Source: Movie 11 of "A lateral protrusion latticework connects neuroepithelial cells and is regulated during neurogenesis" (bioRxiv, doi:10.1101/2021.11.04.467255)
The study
The authors live-image explants of chick embryonic spinal cord, viewed en face from the apical (lumen-facing) side, to describe the membrane protrusions of the apical endfeet of neuroepithelial cells, including protrusions that extend sideways below the adherens junctions.

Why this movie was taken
It is part of the description of these lateral protrusions in cells with no drug or mutant protein. The neural tube was electroporated at HH10-12 with pm-mKate2 and about three hours later with pm-eGFP, both plasma membrane markers, giving a mosaic of labelled cells; unlabelled cells are not visible. Embryos were imaged at HH17-18. Left: pm-eGFP (green). Middle: pm-mKate2 (magenta). Right: merge, with overlap appearing white. The channel assignment is inferred from the colours. Frames are maximum intensity projections of deconvolved stacks, so depth is lost. The printed clock runs from 00:00 to 15:00 (min:s), about 15 s per frame over 61 frames. No scale bar is visible.

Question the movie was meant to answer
How do the protrusions of differently labelled cells behave over time, including in relation to each other?

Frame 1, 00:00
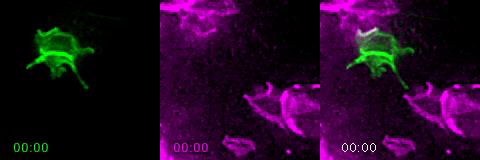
Neuroepithelial cells of the embryonic spinal cord are elongated progenitors that span the wall of the neural tube, each ending at the lumen in a small apical endfoot. Cadherin-based adherens junctions, backed by actomyosin, tie these endfeet into a continuous sheet. Below that belt the cells can also extend membrane sideways, probably by actin polymerisation, which could let them touch cells beyond their immediate neighbours. Labelling separate cells with pm-eGFP and pm-mKate2 allows each protrusion to be assigned to its owner; the apparently empty space between them is presumably packed with unlabelled cells.

At the start, the pm-eGFP endfoot already bears several protrusions: a long, thin, filopodium-like one, shorter processes on other sides, and a ruffled, broader one. The long process ends just short of a pm-mKate2 cell, which extends a wide, thin-looking sheet with bright margins and a short spike beyond its strongly labelled curved border, probably the endfoot edge. The two cells are thus within reach but show no clear overlap here. On its opposite side, the pm-eGFP cell coincides with membrane from another pm-mKate2 cell, suggesting apposition, though in a projection one could simply lie beneath the other. Whether these protrusions are stable or exploratory, one frame cannot tell.

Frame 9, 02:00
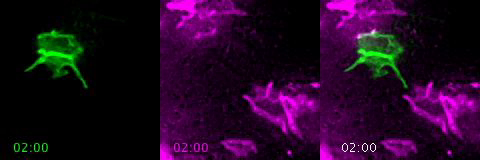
The pm-eGFP cell is keeping some protrusions while withdrawing others, so each seems to be controlled locally. Its short process on the side away from the shorter lateral spike broadens, shortens and is gone by about 01:45, leaving a ruffled margin. Probably actin disassembly or rearward flow outpaced polymerisation there. By contrast, the long filopodium-like process hardly moves and its tip stays just short of the pm-mKate2 sheet. Adhesion to unlabelled cells or a stable actin core could hold it; no labelled contact is visible. Between the two persistent processes, thin membrane keeps remodelling.

The facing pm-mKate2 cell also keeps its sheet and spike, though the spike straightens. Its curved border gradually flattens and the membrane behind becomes patchier, perhaps through changing junctional tension, although tissue movement in depth could contribute. On the opposite side, the pm-eGFP edge flattens and its overlap with pm-mKate2 membrane shrinks but persists, favouring a dynamic apposition without proving contact.

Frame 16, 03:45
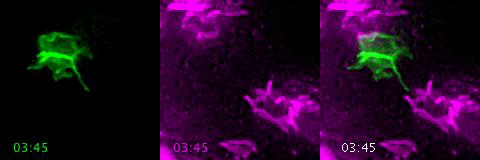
The pm-eGFP cell is advancing the process that had seemed almost static, so its stability was only relative. From about 02:45 the tip creeps toward the pm-mKate2 sheet by roughly a tenth of the process's length while the distal shaft thins and dims. Slow actin polymerisation at the tip could drive this, though tilting or stretching of the process could also contribute. The sheet is not passive: around 02:45–03:15 its pointed corner puts out a faint, thin tip toward the pm-eGFP process, which is gone by 03:30. The gap was narrowest during this brief probe. By 03:45 it is about a quarter smaller than at the start, with no overlap.

Around 03:00 the pm-eGFP cell also sends out a new short process from the margin where one was withdrawn earlier, suggesting that this edge can restart protrusion within minutes. The opposite spike becomes shorter and fainter.

The facing pm-mKate2 cell keeps its sheet and spike, but its curved border shortens and breaks into patches, and bright spots appear near the spike's base. This could be membrane ruffling or folding. On the pm-eGFP cell's other side, the overlap becomes weaker and more diffuse but persists as both membranes remodel.

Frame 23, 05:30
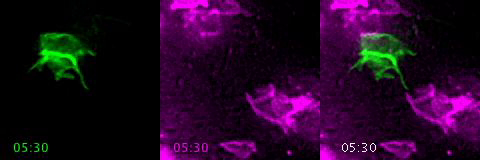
The pm-eGFP process has reached its limit and is backing off: its tip is furthest forward at about 04:00–04:15, and by 05:30 it has given back most of what it gained. Retraction now probably outpaces polymerisation, or the process is slackening or tilting. The pm-mKate2 sheet's pointed corner again sharpens toward it briefly, around 04:45–05:15, yet a narrow gap persists with no overlap. Each cell thus probes this space without holding it, and position alone cannot show that either sensed the other.

The pm-mKate2 cell is much more active elsewhere. Its spike shortens, mostly by 04:30, while the sheet's long margin persists. By 05:00 a membrane ring appears inside the sheet; it widens by 05:15 and by 05:30 has become a diffuse patch merging with the bright border. Such rapid turnover would suit a circular ruffle, a macropinocytic cup or a bleb seen end-on, but the projection cannot separate these, and no uptake is visible.

The pm-eGFP cell's opposite spike sharpens and re-extends after its earlier shortening, while the short process formed around 03:00 persists. Its overlap with the other pm-mKate2 cell remains, fading to a thinner line by 05:30.

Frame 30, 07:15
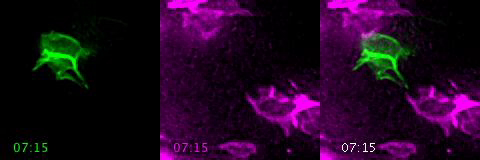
The pm-eGFP cell is now cycling its thin protrusions quickly while its long process, back near its starting length, stays in place. Its opposite spike shoots out to its greatest length by about 06:15 as a faint thread, then is short again by 06:45, as if its actin core collapsed or lost its hold; a tip leaving the imaged volume is less likely but possible. Meanwhile the ruffled lobe between that spike and the long process sends out a thin process of its own, which from 06:30 slants toward the long one until the two nearly converge, perhaps as the edge of a thin web of membrane between them. The long tip still stops short of the pm-mKate2 sheet, and the gap is as wide as at the start.

The pm-mKate2 cell behaves similarly: its spike regrows by 06:00, then shortens again. A second thin process appears from the brighter border around 06:00, peaks near 06:30, then breaks into a fading fragment, and a pointed process lengthens on the opposite side. Diffuse patches come and go within the sheet, while its long margin persists; no vesicle is left behind, which makes uptake less likely without excluding it.

The overlap between the pm-eGFP cell and the other pm-mKate2 cell is now at its weakest, so that apposition is loosening or the membranes are separating in depth.

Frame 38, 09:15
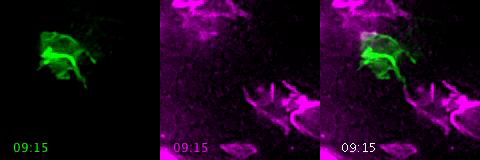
The two cells now meet tip to tip, and the pm-mKate2 cell closes the gap. From 07:30 to 08:15 the pointed corner of its sheet extends into a thin tip, while the pm-eGFP process stays almost in place. Unlike the corner's earlier brief probes, this extension lasts: from about 08:15 to 09:15 the two tips remain aligned end to end, with a remaining gap too small to resolve reliably. This suggests contact, perhaps adhesive, although the projection could hide a gap in depth.

Away from this meeting point, both cells keep remodelling. The pm-eGFP cell pulls back the lobe process that had approached its long one, so any web there was transient. Its opposite spike shrinks to a stub, and from 08:15 the margin that lost and regrew a short process extends again, its end hooked by 09:15. On its far side, the overlap with the other pm-mKate2 cell returns from about 08:30, so that apposition is reversible.

In the facing pm-mKate2 cell, the fragmented second process becomes continuous and lengthens. The sheet's interior thins and bright folds gather toward the cell, probably by rearward flow, while its long margin persists and the curved border becomes continuous again, perhaps as the junctional edge reorganises.

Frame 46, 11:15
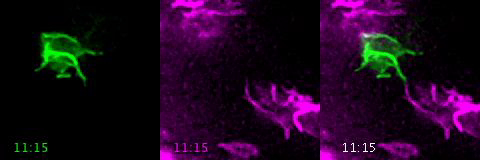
The pm-mKate2 cell keeps extending after the tips have met. Its thin extension lengthens until about 11:00, while the pm-eGFP tip fades and draws back slightly, so the meeting point shifts toward the pm-eGFP cell. From about 09:30 to 11:15 the two signals overlap over a short stretch, as if one process were sliding along the other, which makes a real contact more likely; stacking in depth remains possible. By 11:15 the sheet's kinked corner has become a smooth arc running into the contact, as tension along this margin might produce. The pm-mKate2 extension could be following a retracting partner or pushing past it; the movie reports no force.

Elsewhere, protrusion is still exploratory. The pm-eGFP cell's hooked process breaks from its base and dwindles to a faint remnant, then a process grows from the same margin from about 10:45 and is long and straight by 11:15, suggesting renewed actin assembly. The spike on the opposite side also re-extends by 10:30–10:45.

In the pm-mKate2 cell, the second thin process shortens, a thick fold reaches into the sheet around 10:00–10:30, then draws back, leaving a small ring near the border. This resembles the earlier ruffling; no uptake is visible.

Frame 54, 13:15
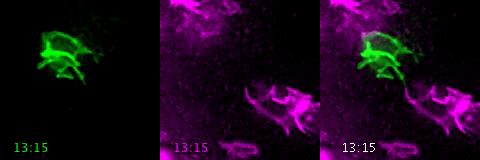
The two processes have stayed aligned for about five minutes, longer than most nearby protrusions, but the contact is loosening or becoming finer. The pm-eGFP process beyond its brighter shaft is now only a faint thread, the pm-mKate2 extension draws back slightly from about 12:15, and the short overlap gives way to an end-to-end arrangement with at most very thin membrane between. Cadherin could hold such a meeting, but neither adhesion nor signalling is shown, and dim bridging membrane may go undetected as pm-mKate2 bleaches.

The pm-eGFP cell's newly extended straight process does not last in that form: from 11:30 it swings toward the pm-mKate2 cell, becoming faint and beaded, and is fragmented by 13:15. Its opposite spike has shortened by 11:45; a separate bright dot lies beyond its tip at 12:15–12:30, then vanishes. The dot could be a tip on an unresolved thin tether or a shed fragment. Beside the long process, the lobe process becomes looped and branched.

In the pm-mKate2 cell, a fold from the border reaches the base of the spike by 12:30, forming a curved ridge across the sheet, probably by ruffling. A ring also reappears near the border around 12:15–13:00, without visible uptake. The sheet's long margin persists.

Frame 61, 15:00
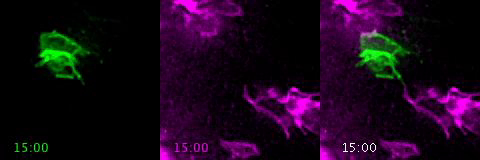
The two processes remain aligned to the end, nearly seven minutes after they met, but continuous contact is no longer certain. The pm-eGFP process fades beyond its bright shaft into a thread, and around 13:45–14:30 a small dim gap separates it from the pm-mKate2 extension; at 15:00 only very faint membrane seems to bridge them. The gap is still smaller than before the meeting. This fits either a fine persistent contact or one that is starting to release. Beside the shaft, the ruffled lobe sends its bar-like process toward the long one again, and by 15:00 the two nearly touch.

In the pm-mKate2 cell, a ridge joining the contact-side corner to the spike sharpens from about 14:00, framing a thin patch of sheet against the persistent long margin. The spike itself collapses into a rounded knob, probably as its actin core shortens and membrane folds. The bright spot inside the cell's curved border disappears by 14:30; it could have moved in depth or been a transient fold.

The pm-eGFP cell's beaded process dwindles, leaving isolated dots. On the side facing the other pm-mKate2 cell, a small spike rises from about 14:00 and coincides with that cell's membrane by 14:45. Their overlap therefore persists and remodels, supporting close apposition, though stacking in depth remains possible.

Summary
Neuroepithelial cells are joined into a sheet by adherens junctions around their apical endfeet, and in this movie they also reach sideways with thin processes and broad sheets, probably driven by actin. A pm-eGFP cell held one long filopodium-like process throughout, while others came and went within minutes: one was lost by 01:45, a new one formed at the same margin at about 03:00, an opposite spike shot out by 06:15 and was short again by 06:45, and a straight process that extended by 11:15 had fragmented by 13:15. A facing pm-mKate2 cell kept the long margin of its sheet, but its spikes, folds and curved border kept remodelling.

The pm-eGFP process crept toward the sheet from about 02:45, reached furthest at about 04:00–04:15 and had largely withdrawn by 05:30. The sheet's corner probed back briefly around 02:45–03:15 and 04:45–05:15. From 07:30 to 08:15 it put out a lasting thin extension that closed the gap. This extension kept lengthening to about 11:00, with a short overlap, while the pm-eGFP tip drew back and faded. From about 12:15 the two were again end to end, joined at most by very faint membrane. On its other side, the pm-eGFP cell overlapped a second pm-mKate2 cell throughout, most weakly around 06:00–08:15.

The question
The movie answers this partly. Differently labelled cells extend, withdraw and reshape lateral protrusions within minutes, and each cell combines persistent with short-lived ones; 00:00, 03:45, 07:15 and 11:15 show this clearly. Protrusions from two cells can also come together and briefly run along each other: a gap is visible at 07:15, the tips align by about 08:15, they overlap slightly at about 09:30–11:15, and they remain aligned, less certainly touching, at 15:00. For comparison, protrusions of mouse spinal cord progenitors last about 4 min at the median (PMC11789279), so nearly seven minutes of alignment suggests a stabilised contact without proving one.

Adhesion, signalling and attraction are not shown. The projection could hide a gap in depth, unlabelled cells are invisible, and this is one meeting between two cells. The overlap with the second pm-mKate2 cell is similarly ambiguous.

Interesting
1. The pm-mKate2 cell completed the meeting after the pm-eGFP process had advanced and backed off, and after two brief probes of its own. It then grew on as its partner withdrew. This could be mutual sensing or coincidence; confidence is high for the order of extension, moderate for the early probes and low for sensing. Extension directions could be compared with and without a nearby tip, and one process laser-ablated to see whether its partner responds. Cadherin or Notch-pathway reporters would test what the contact does; in mouse spinal cord the Notch ligand DLL1 is found on such protrusions (PMC11789279).

2. Transient rings formed in the pm-mKate2 sheet at about 05:00, and near its border at about 10:30–11:15 and 12:15–13:00. They could be circular ruffles, macropinocytic cups or blebs; confidence is moderate that they are real and low about which. An actin reporter, fluid-phase dextran and full z-stacks would separate these.

3. The pm-mKate2 cell's curved border broke into patches by 03:45, was continuous again by about 09:15–11:15, and was irregular again by 15:00. Junctional actomyosin may be remodelling, or the endfoot may be moving in depth; confidence is low. Co-imaging ZO-1 and myosin, with acute ROCK inhibition, would test this.

